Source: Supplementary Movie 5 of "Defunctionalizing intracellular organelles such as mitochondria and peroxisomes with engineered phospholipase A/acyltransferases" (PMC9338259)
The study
The authors build a tool that brings a truncated human phospholipase, PLAAT3-18TM, from the cytosol to the surface of a chosen organelle in living cells. Rapamycin makes an FKBP tag on the enzyme bind an FRB tag on an organelle anchor. They test what this does to the organelle.

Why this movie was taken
It follows a mitochondrial matrix protein during recruitment of the active enzyme. COS-7 cells express YFP-FKBP-18TM (not shown), Su9-CFP and mCherry-FRB-MoA, and are treated with 100 nM rapamycin; the time of addition is not stated for this movie. A separate movie uses a lipase-dead enzyme. Left panel: Su9-CFP (cyan), mitochondrial matrix marker. Middle: mCherry-FRB-MoA (red), the anchor on the mitochondrial outer membrane. Right: merge. Live fluorescence microscopy, 121 frames, about 1 min apart; printed clock 0.2 to 120.9 min. Scale bar 10 µm.

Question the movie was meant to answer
Do the matrix marker and the outer-membrane marker change over time under this treatment, and if so, how, where and when?

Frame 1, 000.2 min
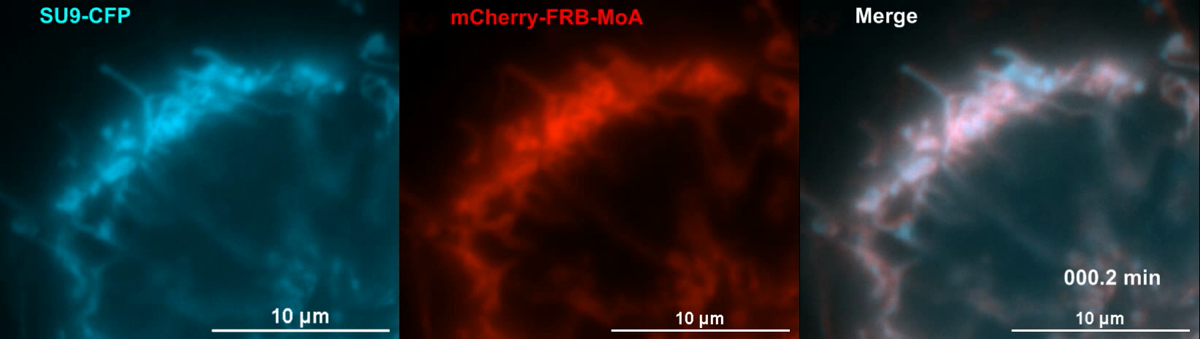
This COS-7 cell carries a switch for attacking its mitochondria from the cytosolic side. The Su9 presequence takes CFP through both membranes into the matrix, so its retention there reports whether the inner compartment is sealed. The MoA tail holds mCherry-FRB in the outer membrane facing the cytosol, where rapamycin can dock YFP-FKBP-18TM. Truncated PLAAT3 should then cleave acyl chains from phospholipids in that membrane; the movie asks whether the damage stays at the surface or lets matrix protein escape.

At 0.2 min the mitochondria still look intact and tubular. They crowd in an arc around a large region free of organelles, probably the nucleus, and thin tubules reach outward from the cluster. Both markers follow the same organelles, as expected when a filled matrix lies inside a labelled outer membrane; in the dense cluster the anchor looks smoother, and the two membranes and matrix cannot be separated at this resolution. Weak CFP also hazes the presumed nuclear area, where mCherry is much darker. That could be unimported Su9-CFP, autofluorescence or out-of-focus light, and it is the baseline against which any later release must be judged. Because the enzyme is not shown and the time of rapamycin addition is not given, recruitment may or may not have begun.

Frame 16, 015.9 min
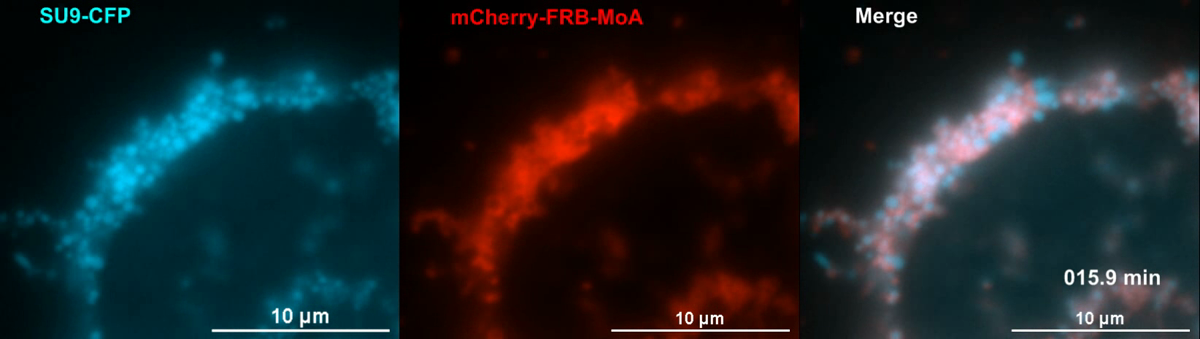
The mitochondrial network collapses into separate round bodies within minutes, while the matrix keeps its protein. Tubules persist to 4.9 min; by 5.9 min the matrix CFP is breaking into beads although much of the mCherry anchor still traces continuous tubules. By 7 to 11 min the anchor forms small rings in places, as expected of outer membrane around a rounded matrix, and the remaining minutes mainly pack the spheres against the presumed nucleus. The matrix therefore seems to round up before the outer membrane divides, though blur in the cluster limits this. In a companion recording of the same enzyme, outer membrane likewise bridges swollen beads as thin threads before they separate.

The clock skips from 2.2 to 3.9 min and the field shifts there, so rapamycin was probably added in that pause, with beading about two minutes or a little more later. Such speed would fit recruited PLAAT3 producing lysophospholipids and fatty acids that disturb membrane curvature and potential, with OPA1 processing, Drp1 fission or swelling as possible routes; none is tested here. In the companion lipase-dead movie the network stays tubular for two hours, so recruitment or light alone is unlikely to do this. CFP remains concentrated in spheres and the nuclear haze does not rise, so the inner compartment has not broadly leaked.

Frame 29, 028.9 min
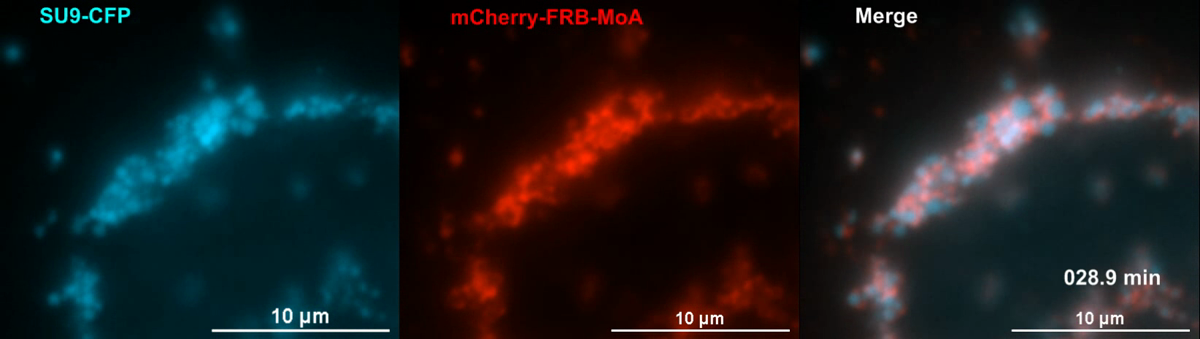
The fragmented mitochondria now clump, and a few enlarge, but most still hold their matrix protein. The perinuclear arc thins and opens a gap at one end between 19.9 and 22.9 min, leaving separate clusters and a few isolated bodies toward the periphery; at the other end the CFP bodies also part while the anchor still bridges them. Most measurable CFP bodies stay near 0.6 µm across, but some swell or merge to larger spheres. No tubular network re-forms, so fission is not being balanced by visible fusion.

Within the clusters, the mCherry anchor changes from a smooth band to a honeycomb with dark cores, clearest from about 20 to 23 min, while CFP fills rounded cores between anchor-rich borders. This fits outer membranes wrapped around rounded matrices. Where the anchor sits in patches to one side, the outer membrane could be bunching or pulling away; in a companion recording of this enzyme many anchor rings turn into crescents and patches. Blur or movement between exposures could also separate the colours here.

Matrix CFP seems to dim, but the display appears rescaled frame by frame, so its brightness cannot be compared over time. Relative to the brightest mitochondria, the nuclear haze falls slightly, so inner-membrane rupture is not yet evident.

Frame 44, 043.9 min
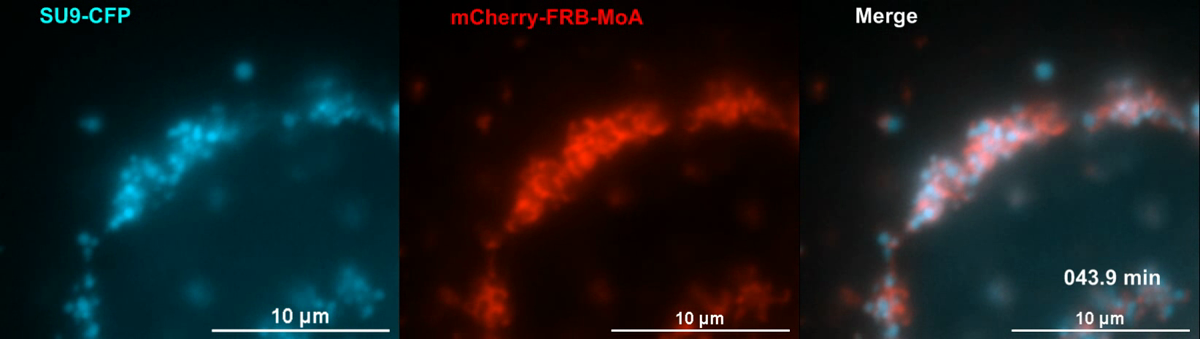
Individual mitochondria now lose their matrix protein one at a time, while the outer-membrane anchor stays behind. A second gap opens in the arc by about 34 min, and at the end of the main cluster beside it swollen CFP-filled spheres disappear in turn: one gives way to diffuse signal between 35.9 and 36.9 min, and another, still bright at 39.9 min, blurs at 40.9 and is gone by 41.9. mCherry remains sharp there, leaving an anchor-rich, matrix-poor tip. Uniform bleaching would not pick out single organelles, and focus drift should blur both markers. Emptying within one to two minutes suggests that an inner membrane fails abruptly rather than leaking slowly.

The nuclear haze of CFP also rises, as expected if released CFP, small enough to pass nuclear pores, spreads through the cell, though display scaling could contribute. Inner-membrane failure is therefore now likely in some mitochondria, probably through lipid damage or osmotic swelling.

Neighbours still hold bright CFP, so the failure is asynchronous. One isolated sphere, about 1 µm across, wears a complete anchor ring until 40.9 min, then only a crescent at 41.9 and a small cap by 43.9, while its CFP stays round. Its outer membrane may have opened and drawn back, leaving the inner membrane sealed, but the sphere also drifts slightly out of focus.

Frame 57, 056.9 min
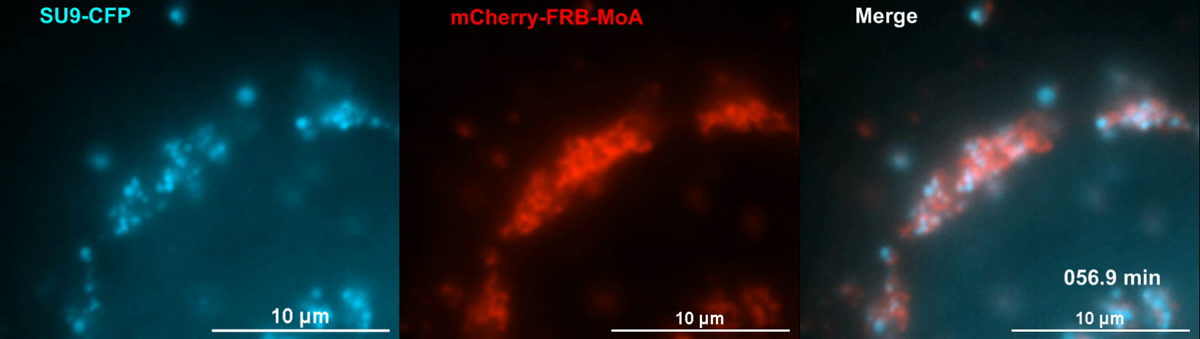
Matrix protein loss now spreads through the main cluster, and the released CFP is probably filling the cell. Between 43.9 and 56.9 min the packed CFP spheres thin to scattered, mostly smaller bright bodies, while the mCherry anchor keeps a nearly continuous honeycomb with many matrix-poor compartments. The nuclear haze of CFP rises mainly between about 45 and 53 min and then levels, while the space outside the cluster stays darker and mCherry shows no matching rise. Part of that rise is display scaling, because the brightest mitochondria are the ones being lost; measured against a sphere that is still filled, the haze gains only about a quarter. The pattern still favours inner-membrane permeabilisation over bleaching or defocus.

At the cluster tip that had already lost CFP, the anchor outlines a wide, thin-walled loop from about 53 min, probably a swollen outer-membrane remnant. The smaller CFP bodies may be condensed or partly emptied matrices.

Failure remains asynchronous: the isolated sphere stays filled. Its anchor is now mostly a bright patch on one side with at best a faint rim, even at 48.9–50.9 min when its CFP is sharp, so defocus alone does not explain the lost ring. An outer membrane drawn back from a still-sealed matrix is a plausible reading. In apoptotic cells, inner membrane can likewise bulge through outer-membrane openings before it leaks (PMC6120664).

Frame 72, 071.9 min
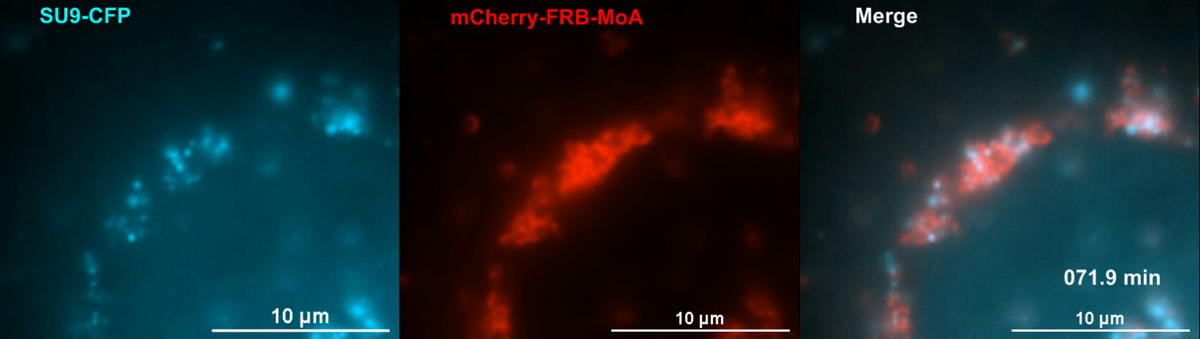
The mitochondria keep losing matrix protein, but more gradually now, leaving clumped outer-membrane shells with small remnants of CFP inside. In the main cluster, the CFP bodies thin to scattered puncta by 71.9 min while the mCherry anchor stays strong, its honeycomb packing more tightly. The nuclear haze stays high with at most a small further rise, as expected if most of the releasable CFP is already out; the puncta are probably condensed or resealed matrices, though slower leakage would look similar.

The wide anchor loop at the cluster tip is gone by 58.9 min, leaving a small curved fragment nearby until about 69 min, so that swollen shell probably collapsed or tore. The cluster also thins and nearly separates in two around 67–69 min.

The isolated sphere by the gap is sharp with a faint anchor rim at 58.9 min, its CFP blurs at 62–69 min, then recovers by 71.9. That reversal indicates focus drift rather than rupture. Farther out, another body loses most of its CFP over about five minutes after 58.9, leaving faint puncta, while two or three small anchor shells stay in focus at the same place. That is consistent with individual failure, here slower than an abrupt burst.

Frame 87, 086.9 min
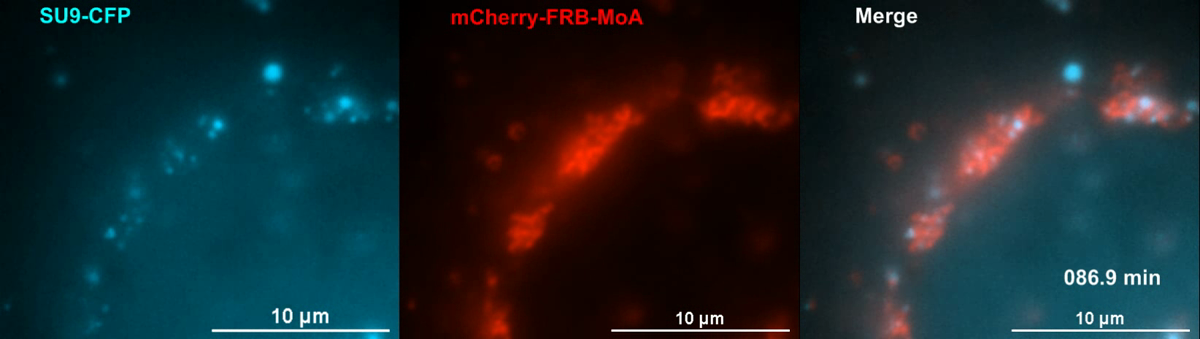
The mitochondria have mostly finished emptying: matrix protein continues to drain from the last remnants, while the outer-membrane shells persist. From 71.9 to 86.9 min, the CFP puncta in the main cluster fall from about twenty to little more than a dozen and grow fainter, and the cluster across the gap also thins to a few bright bodies. The mCherry anchor keeps its dense honeycomb there. The nuclear haze of CFP shows no lasting rise: it climbs slightly to about 79 min and dips by 83–86. Little releasable protein may remain, but the dip comes as the isolated sphere is the brightest object, so display scaling explains it as well as bleaching or loss from the cell.

The main cluster has parted into two compact anchor-rich clumps. Toward the periphery, two small anchor rings hold almost no CFP, consistent with emptied single mitochondria whose outer membrane still forms a shell.

The isolated sphere sharpens and brightens from about 76 min, probably by coming into focus, with only faint anchor nearby. Its retained CFP shows that failure is not universal. Low anchor from the start cannot explain this, because the same sphere wore a complete anchor ring before about 41 min; losing its anchor-bearing membrane early may instead have spared the matrix from further attack.

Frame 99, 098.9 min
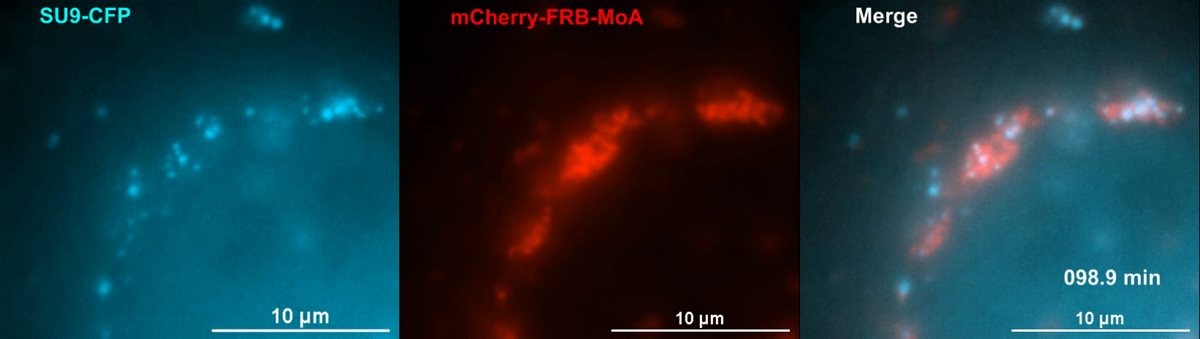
The emptied mitochondria now collapse and compact, while small matrix remnants persist. The two peripheral outer-membrane rings still have dark centres at 88.9 min, draw together, and by 92.9 min form one short, irregular patch that thins and fades by 98.9. Such shells have probably deflated and stuck together, although tilting or defocus could hide their lumens. The smaller anchor clump narrows to a strip, while the larger keeps its honeycomb. About fifteen CFP puncta remain in the main cluster throughout, fitting condensed or resealed matrices better than steady draining.

The isolated sphere loses its sharp CFP outline after 88.9 min and, after partly sharpening again at 92.9, becomes a broad, faint patch by 96.9–98.9. It may have failed late, but freed CFP should disperse within seconds, so the fluctuation and the lingering patch favour movement out of focus.

The nuclear haze brightens again from about 90 min, by roughly a third, and the puncta do not brighten above their surroundings to match, so display rescaling alone does not account for it. A late release, perhaps from mitochondria elsewhere in the cell, is possible. Weak mCherry over the nuclear area rises too, however, so thickening of the cell or stray out-of-focus light probably contributes.

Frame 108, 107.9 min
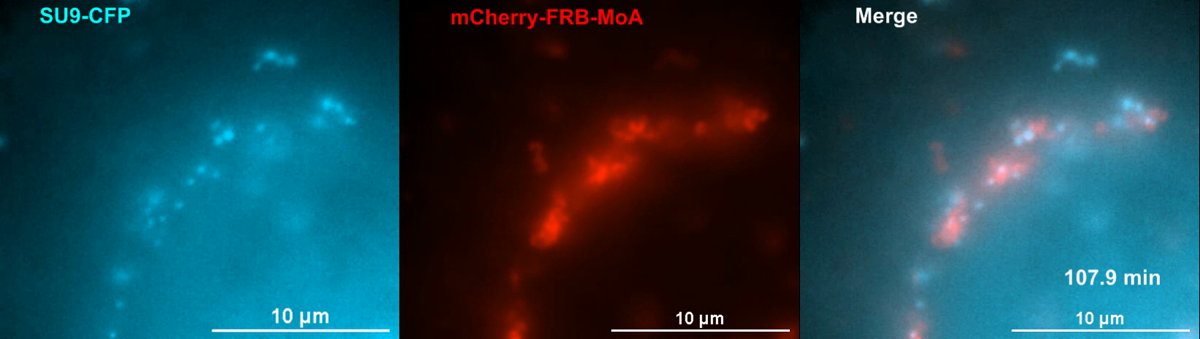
The emptied mitochondria now break apart as clumps, while bodies outside the arc begin to move inward. The larger anchor-rich clump splits across a narrow waist, clearly by about 103–105 min, and its upper piece still shows a shell around a dark core. The cluster across the gap loosens at the same time, leaving one small anchor-bearing body behind. A short chain of bodies outside the arc travels about 2 µm toward the cluster from 98.9 to 107.9 min. Separation of adhering shells by cell shape change, perhaps early retraction, is therefore likely; residual cytoskeletal pulling is possible, and no new tubules form.

The nuclear haze of CFP climbs by about another third, while the CFP puncta of the main cluster drop from about fifteen to ten and lose contrast. That could mean further release from the remnants, but mCherry over the nuclear area rises as well, so thickening of the cell and loss of focus would give the same picture. The puncta that remain still suggest condensed or resealed matrix. The chain keeps sharp CFP with only faint mCherry, so some mitochondria hold their matrix this late; whether low anchor spared them or they lost anchor earlier cannot be told.

The peripheral anchor patch sharpens again into a short, curved strip, so its fading by 98.9 min was probably defocus rather than further loss.

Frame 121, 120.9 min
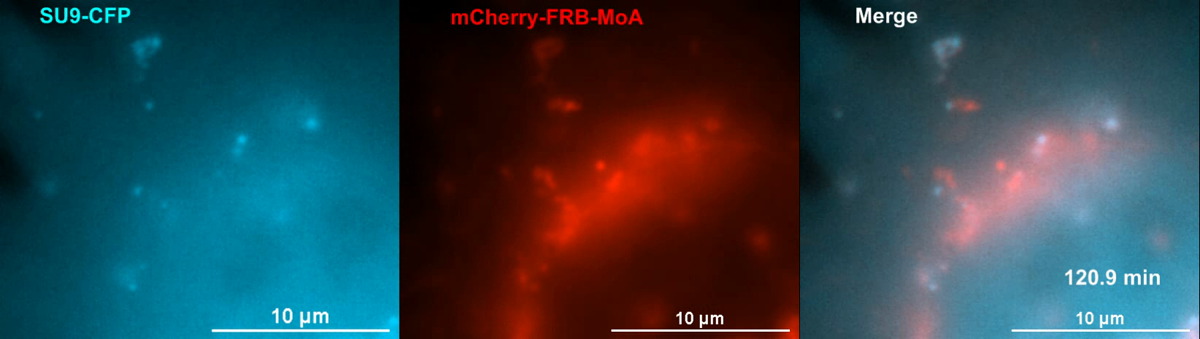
The cell itself now seems to be contracting, carrying its damaged mitochondria inward and probably upward as it rounds. The chain of bodies outside the arc keeps drifting toward the perinuclear cluster, another 2 µm by about 116 min, and dark, apparently cell-free zones open at the periphery from about 115 min. The main anchor honeycomb blurs into broad haze while a peripheral strip and small spheres stay sharp, so lifting of the thick cell centre out of focus explains this better than outer membranes dissolving. Some anchor release cannot be excluded, because mCherry haze over the nuclear area rises steeply by 120.9 min.

Few sharp CFP puncta remain, but defocus prevents counting this as further leakage. The nuclear CFP haze persists without climbing much further, suggesting the plasma membrane has not broadly opened. A body arriving from the periphery carries CFP as a rosette of several separate puncta with faint anchor, which then loosens, so it is probably a clump of small matrix remnants rather than one swollen mitochondrion. Contraction would suit stress or early cell death. The lipase-dead cell keeps its shape and its network over the same time, which argues against phototoxicity alone, though that is a single comparison.

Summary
Rapamycin should dock truncated PLAAT3 on mCherry-FRB-MoA in the mitochondrial outer membrane, where the enzyme can cleave phospholipids. Su9-CFP then reports whether the matrix stays sealed. The enzyme itself is not shown; a clock skip between 2.2 and 3.9 min probably marks rapamycin addition.

At 0.2 min the mitochondria are tubular and both markers follow them. By about 6–11 min the tubules break into spheres, which clump near the presumed nucleus and never re-form a network. CFP still fills most spheres at 28.9 min, ringed by anchor. From about 36 min individual mitochondria lose CFP, some within one to two minutes, while their anchor shells persist. Loss spreads through the main cluster by 57 min, and diffuse CFP rises over the nuclear area, mainly at 45–53 min and again after 90 min. By 72–87 min mostly small CFP puncta remain inside compact, anchor-rich clumps, which later split. Bodies drift inward from about 99 min, and by 115–121 min the cell probably contracts and lifts out of focus. Fragmentation therefore precedes matrix loss by roughly half an hour, probably because lipid damage or swelling eventually opens the inner membrane.

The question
Yes, both markers change, but differently. Matrix CFP goes from tubules to spheres, then disappears mitochondrion by mitochondrion, mainly between 36 and 72 min, as diffuse CFP rises in the nuclear area. The outer-membrane anchor also goes from tubules to rings and a honeycomb, but stays on clumped mitochondria until late blurring. Compare 0.2, 28.9 and 71.9 min; 98.9 min shows the persisting shells, while 120.9 min is compromised by focus.

In the companion lipase-dead movie both markers stay on a tubular network for two hours and the nuclear CFP haze, present from the start, does not rise. That supports catalysis as the cause and shows that nuclear CFP alone does not prove release. In another companion movie, mitochondria that fragment also lose membrane potential. How PLAAT products damage the membrane remains unclear (PMC11989323). Frame-by-frame display scaling inflates the haze rise: against a still-filled sphere it is only about a quarter by 50 min. The rise after 90 min may partly be cell thickening, because mCherry haze rises too.

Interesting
Matrix CFP beads by 5.9 min while much of the anchor still looks tubular, and a companion movie shows thin outer-membrane threads between beads. Inner compartments may constrict before the outer membrane divides. Confidence is moderate, because of blur. Super-resolution imaging with Drp1 or OPA1 loss could test it.

Mitochondria fail asynchronously. One isolated sphere wore a complete anchor ring until 40.9 min, then only a cap, yet kept its CFP until at least 88.9 min. Its outer membrane may have opened and retracted while the inner membrane stayed sealed, sparing it from further attack. Confidence is high for asynchrony and low to moderate for retraction. Imaging YFP-FKBP-18TM with an inner-membrane marker and a potential dye would test it.

Bright CFP puncta persist inside anchor-rich clumps after most CFP has gone. They could be resealed or condensed matrix, or aggregated protein. Confidence is moderate that they persist and low on their nature. Photobleaching single puncta, correlative electron microscopy and an inner-membrane marker would distinguish these. A related check is whether cytosolic CFP is released or newly made and not imported: photoconvertible Su9 or cycloheximide would tell.

